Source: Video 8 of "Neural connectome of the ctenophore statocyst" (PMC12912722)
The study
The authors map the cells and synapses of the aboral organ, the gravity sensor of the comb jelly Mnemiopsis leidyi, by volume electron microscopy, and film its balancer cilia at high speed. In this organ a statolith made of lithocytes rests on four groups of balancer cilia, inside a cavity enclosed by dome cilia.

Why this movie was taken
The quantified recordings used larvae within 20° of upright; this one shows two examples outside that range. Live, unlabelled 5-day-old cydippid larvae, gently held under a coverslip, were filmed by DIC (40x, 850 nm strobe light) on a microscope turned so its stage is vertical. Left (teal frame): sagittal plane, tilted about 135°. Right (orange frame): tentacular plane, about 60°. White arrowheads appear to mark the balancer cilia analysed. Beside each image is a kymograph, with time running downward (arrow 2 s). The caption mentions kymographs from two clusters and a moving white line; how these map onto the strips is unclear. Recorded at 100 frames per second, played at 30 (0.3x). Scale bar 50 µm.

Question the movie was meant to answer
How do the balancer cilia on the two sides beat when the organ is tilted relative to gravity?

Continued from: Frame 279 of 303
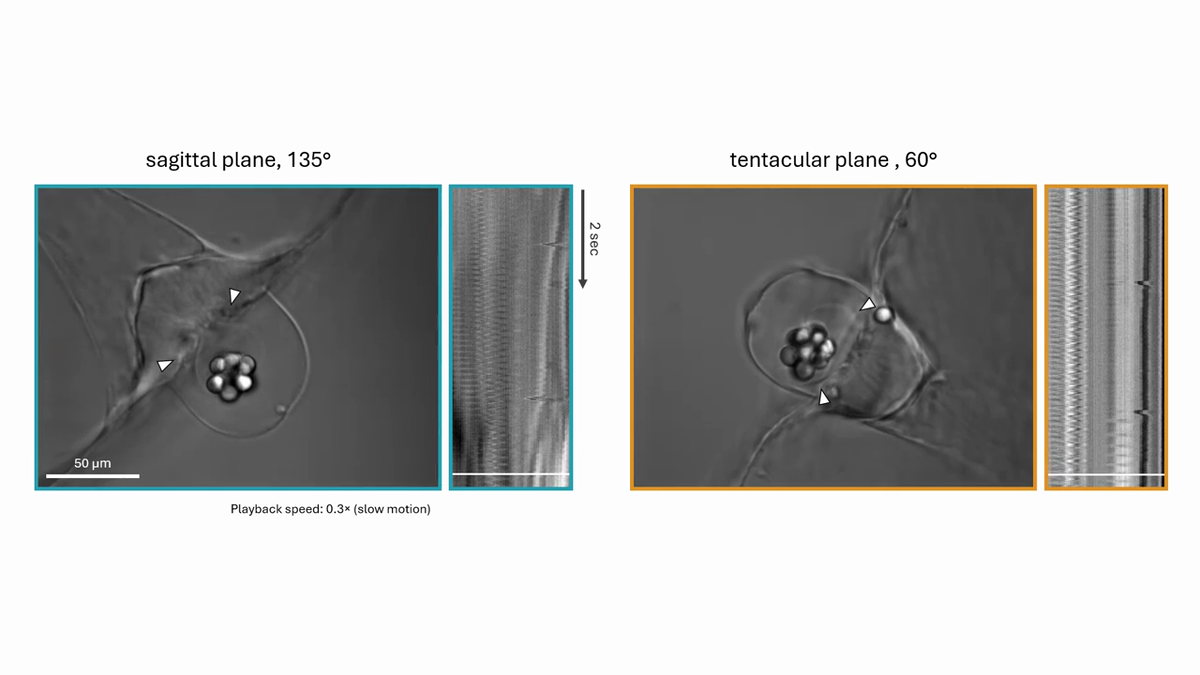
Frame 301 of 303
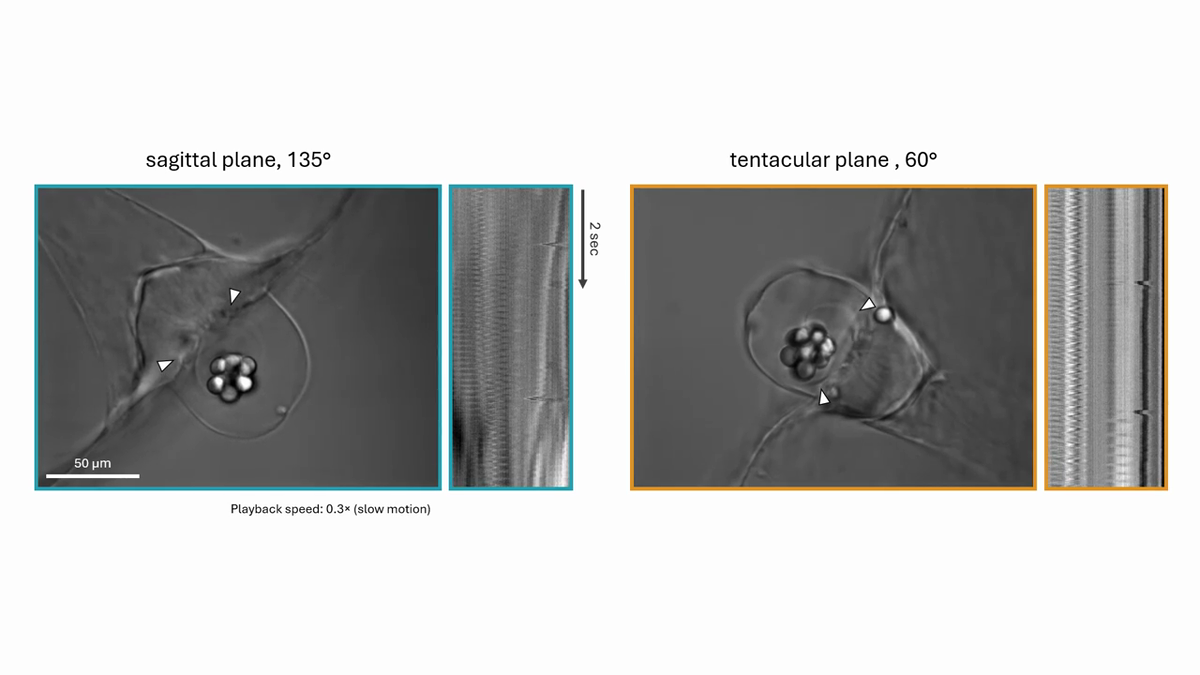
The recording ends with both organs still uneven: the upper balancers beat regularly, and the lower ones make no third full stroke. In the 60° larva, the slow rhythm beside the statolith continues at about five cycles per second, and the lithocyte cluster has crept about 1.5 µm up since before the lower group's second stroke. The load on the balancers may therefore have begun to change slightly there. In the 135° larva the cluster has stayed within about half a micrometre of its place, although the whole animal has drifted by about 10 µm.

Over roughly 6 s at a fixed tilt, each larva therefore shows a rhythmic upper group and a lower group that is nearly silent apart from two single strokes. The groups are evidently not locked together by the shared statolith. Probably each group's excitability is set separately, by its own load, by neural input or by both. The movie cannot choose between these, and without an upright baseline for these animals it cannot show that tilt caused the difference.

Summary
The aboral organ senses gravity through lithocytes resting on four groups of balancer cilia; in ctenophores generally, statolith load alters balancer beating, which paces the comb rows. Both organs stayed strongly tilted for about 6 s. In both larvae the upper balancers beat throughout: about nine cycles per second at 135°, and at 60° two overlapping rhythms of about 9.5 and 7 per second. The lower balancers held one curved pose and made only two single strokes of about 0.1 s each: near 1.2 and 4.3 s at 135° (frames 57–61, 210–215), and near 1.9 and 4.6 s at 60° (frames 94–98, 223–228). Neither the upper rhythms nor, at 135°, the statolith's position changed with them.

The 135° animal drifted by about 10 µm, but statolith, dome and body moved together to within about half a micrometre. In the 60° larva the statolith crept about 1.5 µm upward after the lower group's second stroke, and a new rhythm, quickening to about five per second, appeared at its floor-facing edge.

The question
Answered for these two larvae. Under large tilt the sides beat very differently: the upper group rhythmically, the lower group almost never. The strokes are visible beside the arrowheads, and lines drawn from upper to lower group give the same pattern as the kymographs, with the zigzag above and the straighter trace below. The upper rhythm continues through each lower stroke, so the groups are not locked together.

In near-upright larvae filmed in the same study, both marked groups beat, at about 2.5 to 4 cycles per second in the two arrest examples checked, before falling quiet; in one of these they stopped within a fraction of a second of each other. With two tilted animals, two different planes, and no upright baseline or return, this movie cannot show that tilt caused the asymmetry or the faster beat.

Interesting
1. The lower group makes isolated strokes 2.6 to 3.1 s apart while the upper rhythm continues. This could mean a subthreshold group receiving occasional excitation, for example from the aboral nerve net, which synapses on balancer cells and is thought to coordinate arrests and re-beats (PMC13482580). High confidence in the strokes, low in their cause. Test: film for minutes with calcium imaging of balancers and nerve net, and block synaptic transmission.

2. After the second lower stroke at 60°, a quickening rhythm appears beside the statolith, the cluster creeps upward, and the slower upper rhythm falls from about 7 to between 5 and 6 per second. Another balancer group may have resumed beating and changed the load. High confidence in the rhythm, moderate in the creep, because tissue at the lower dome edge shifts too; low confidence in the cause. Test: focus through all four groups during such an episode.

3. Balancers move the statolith very little. At 60° it rocks by about 0.2 to 0.3 µm at the beat frequencies while the dome hardly moves; at 135° the whole organ trembles with it at about nine per second. Strokes may transmit little force, or the statolith's mass and attachments may resist it. Moderate confidence. Test: track lithocytes at the full recording rate and finer spatial scale, before and after arrest of each group.

